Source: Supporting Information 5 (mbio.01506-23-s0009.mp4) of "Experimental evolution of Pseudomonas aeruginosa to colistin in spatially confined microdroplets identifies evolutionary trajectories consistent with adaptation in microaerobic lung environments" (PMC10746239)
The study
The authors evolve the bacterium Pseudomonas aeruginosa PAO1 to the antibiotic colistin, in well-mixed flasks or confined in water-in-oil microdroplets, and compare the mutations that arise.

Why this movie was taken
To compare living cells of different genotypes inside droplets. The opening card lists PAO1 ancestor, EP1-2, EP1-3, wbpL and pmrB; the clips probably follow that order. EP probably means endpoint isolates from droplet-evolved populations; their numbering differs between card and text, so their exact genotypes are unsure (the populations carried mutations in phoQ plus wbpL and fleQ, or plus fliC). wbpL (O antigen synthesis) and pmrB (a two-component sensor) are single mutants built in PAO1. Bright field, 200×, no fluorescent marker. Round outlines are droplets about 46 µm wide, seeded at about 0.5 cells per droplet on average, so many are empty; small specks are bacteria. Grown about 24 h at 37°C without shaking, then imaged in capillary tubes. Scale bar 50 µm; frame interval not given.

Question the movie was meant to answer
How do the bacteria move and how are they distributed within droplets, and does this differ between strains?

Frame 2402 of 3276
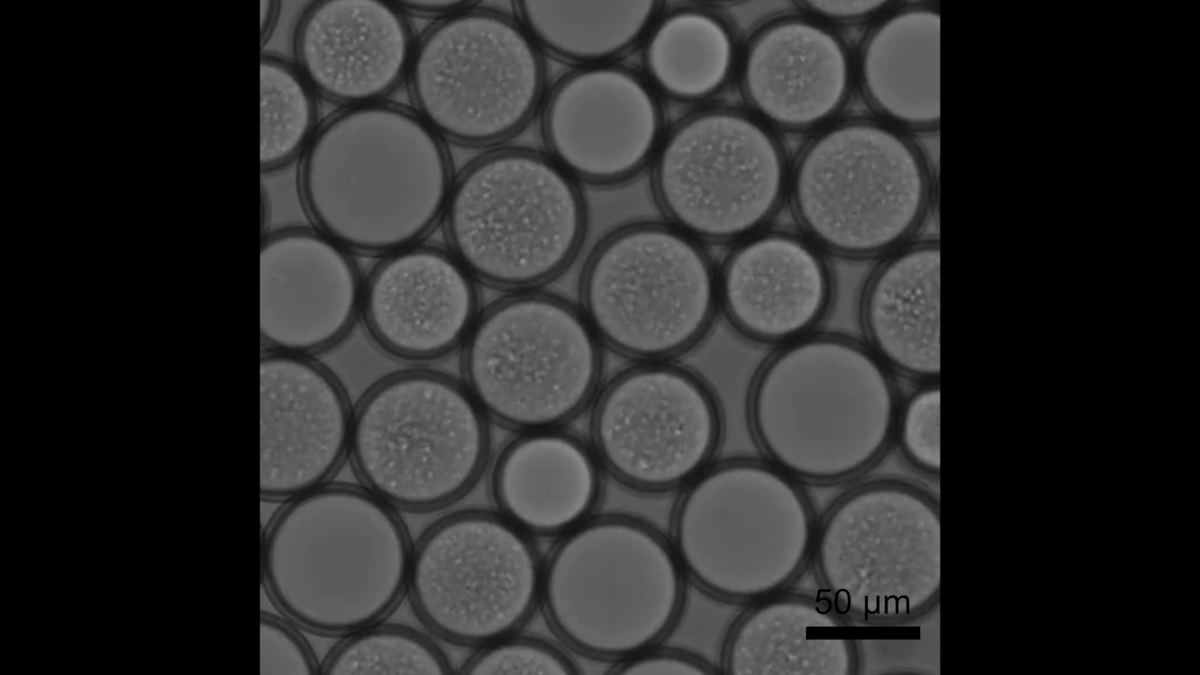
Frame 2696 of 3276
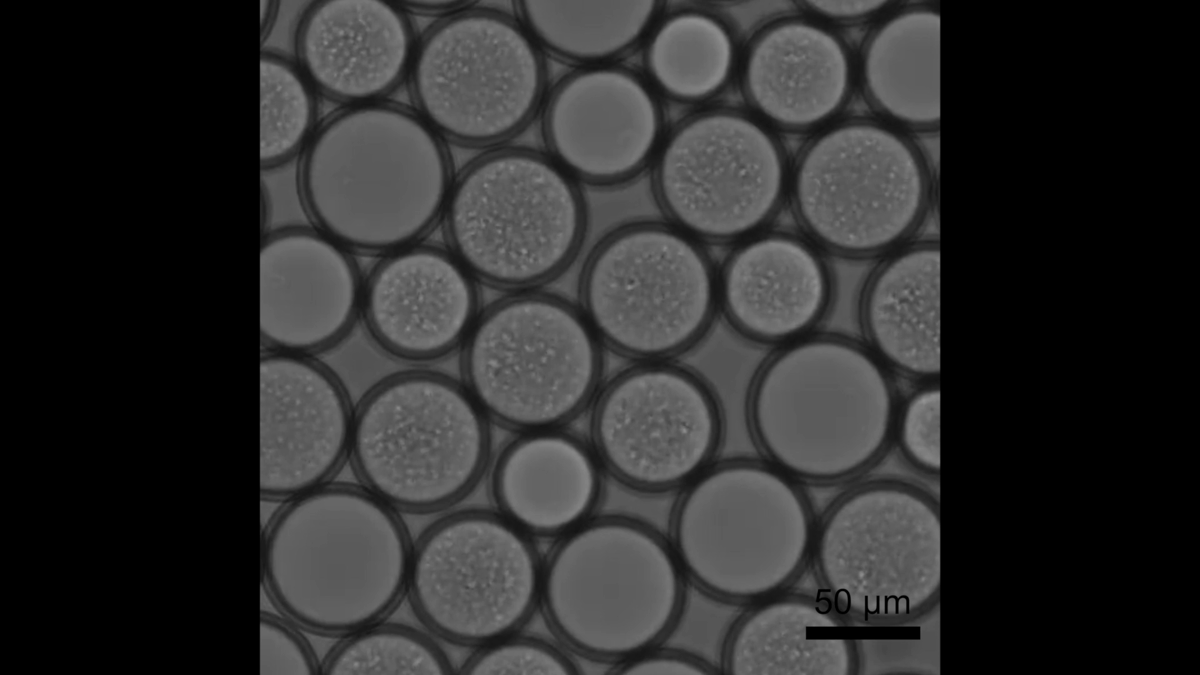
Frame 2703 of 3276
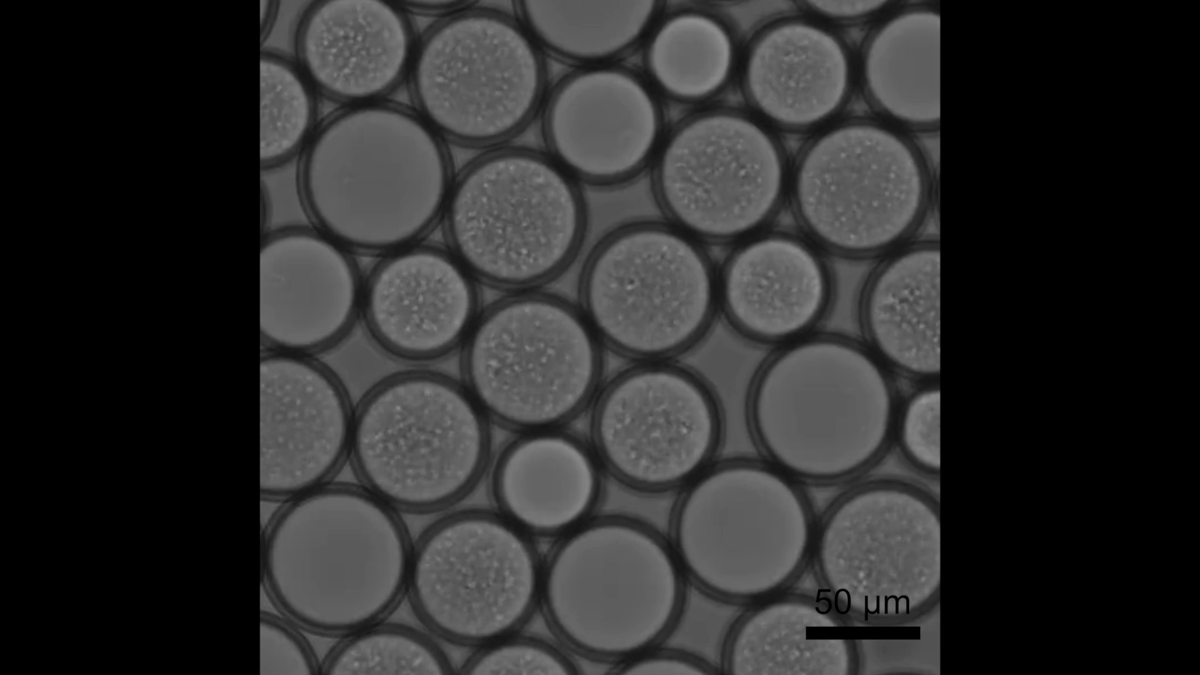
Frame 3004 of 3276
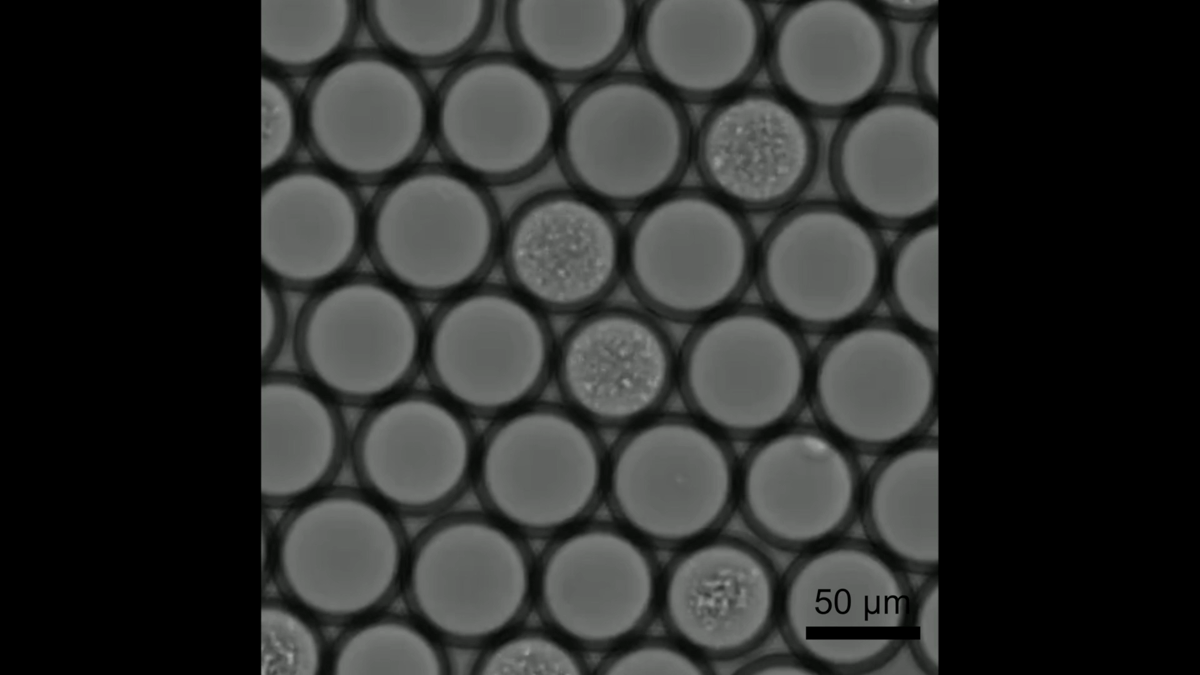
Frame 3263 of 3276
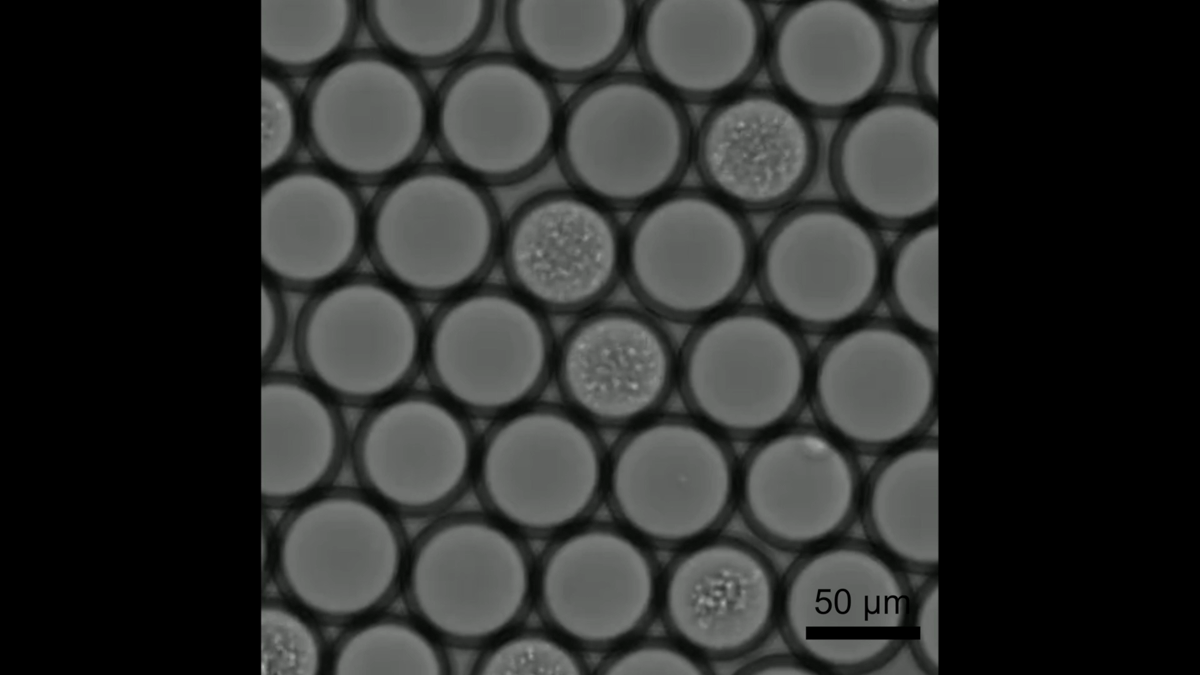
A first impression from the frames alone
Mutants presumed to have intact flagella move like diffusing particles, while the ancestor's populations turn over quickly. Seen: ancestor grain is mostly replaced within six or seven frames. wbpL specks can be followed and move about 0.2 µm in six frames and 0.65 µm in 48; pmrB specks move about 0.3 and 0.95 µm (notes). Known: neither mutation should remove flagellar genes. Inference: surface lipid changes, growth phase or oxygen loss may leave motors idle, or unnoticed second mutations may be present. If real, a colistin-resistance or O antigen mutation alone would be linked to lost swimming in confined droplets. Limits: unknown and possibly unequal frame intervals, one field per strain, and crowding in the ancestor.

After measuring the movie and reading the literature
Two resistance mutants drift instead of swimming in droplets
In this movie the parent bacteria move fast inside their droplets, but in 12 of 12 measured droplets of two mutants, whose known mutations leave the flagellar genes alone, the cells only jiggle like passive particles; whether the mutation, oxygen shortage, or how they were made and filmed is the reason was not tested.

Pseudomonas carrying only a wbpL or a pmrB mutation seem not to swim inside droplets, although neither mutation touches a flagellar gene. What cannot be answered here comes first: there is one field per strain, no frame interval, and no oxygen or sequencing test, so the cause is untested.

The motion itself is clear. In 12 of 12 measured mutant droplets (8 wbpL, 4 pmrB) no fast component is present, against 6 of 6 ancestor droplets with one. Adding one full-contrast artificial swimmer to a mutant droplet is enough to register in every case, although faint swimmers, or ones blurred by compression, could be missed. Tracked specks move 0.20 µm (wbpL) and 0.28 µm (pmrB) in six frames and 0.62 and 0.92 µm in 48, with squared displacement growing in proportion to time, as for passive particles. A slowed-down swimmer would give a slope near 1.95. In the ancestor, 0.62-0.65 of the pattern is replaced in six frames in three of five droplets, 0.52 in one and 0.27 in another; in the mutants 0.01-0.03. Fainter, sparse-looking ancestor droplets are also fast, so crowding alone is not the cause.

Some measurements are less tidy. Compression makes six-frame steps uneven. Single droplets scatter in slope (0.70-1.30). EP1-3, which might have served as a passive clock, is too noisy to calibrate the frame interval, and the few ancestor specks that can be linked are slow. The speed ratio of roughly 15-30 per frame is therefore not a ratio of true speeds.

I favour a shared condition, at about 45%. The two clips look like a separate session, with almost no stage drift and less noise. The paper shows oxygen falling along a droplet capillary and pmrB growing poorly when static and sealed. Two unrelated mutations with one phenotype fit a common cause such as oxygen shortage. A hidden second mutation is credible, since only Sanger sequencing of the constructs is described and flagellar mutations arise readily here. A direct genetic effect is possible, but O-specific antigen mutants of PA14, the nearest case I opened, swim at normal speed in liquid; wbpL loss in plant Pseudomonas reduces swarming.

The paper reports a motile ancestor and slow endpoint isolates, credited to fleQ and fliC, discusses wbpL only for clumping and does not mention pmrB motility. Fig 6 is stills. What is left as new is narrow: in these two fields, single mutants without known flagellar lesions also do not swim, so slow movement in such a clip does not by itself identify a flagellar mutation.

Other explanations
1. The mutations themselves stop swimming (about 20%). For: isogenic intent; a PAO1 core-truncated LPS mutant has reduced flagellar motility (Lindhout 2009, only as cited); pmrB regulates many genes. Against: that effect is attributed to surface attachment; O-specific antigen mutants of PA14 swim at normal speed in liquid; two unrelated genes, one field each.
2. Unnoticed second mutation or different lab stock (about 20%). For: Methods mention only Sanger sequencing of the constructs; flagellar mutations arose readily here even in the drug-free control; shared construction route. Against: must have happened in both.
3. Clumped or settled cells dominate and swimmers are hidden out of focus or by compression (about 10%). For: the paper reports clumping in wbpL; compression damps weak changes. Against: one injected full-contrast swimmer per droplet is detected in 12 of 12 droplets, although injected after compression; the method also sees motion in low-contrast ancestor droplets.
4. Unequal frame interval (about 5%). Against: a slowed swimmer gives MSD slope 1.95 in simulation, not about 1; matching the ancestor needs a 15-30 times longer interval in its clip. The true speed ratio remains unknown, and the EP1-3 clock is too noisy to fix it.

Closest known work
Nearest: PMC13753792 (passages opened): PA14 O-specific antigen mutants keep flagella; swim-agar spread is reduced in orfM/orfN, but single-cell speed in liquid is unchanged. Same: O antigen loss and motility. Differs: not wbpL, not PAO1, no droplets, swimming retained; only cells above 15 µm/s were counted, so arrested cells would be missed.
PMC6804347 (passages opened): wbpL deletion in plant Pseudomonas reduces swarming. Differs: surface swarming, other species.
PMC12189927 (passages opened): builds a pmrB allele in PAO1 and PA14; the search words found no motility result.
PMC10746239 (source, opened): endpoint isolates with flagellar mutations slow in droplets.
Search lists only: PMC6709506, PMC10569645, PMC13101515.
Left as new: non-swimming wbpL(Δ229) and pmrB(L108Q) cells in these two droplet fields, cause unknown. I found no print report of either, within a limited search.

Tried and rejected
Loop or splice: correlation falls steadily, no loop. Camera noise as cause of ancestor turnover: 0.5-9% of variance. The clipped 'zero' intercepts of a check were redone unclipped with injected swimmers. EP1-3 as a frame-interval clock: dropped as strong evidence (noisy, slopes from 0.03 to 1.30 per droplet). Droplet (610,20) contained an edge and was left out. Ancestor single-cell speed and an absolute diffusion coefficient were not obtainable. EP1-2 was not used for rates because clumps dominate it.

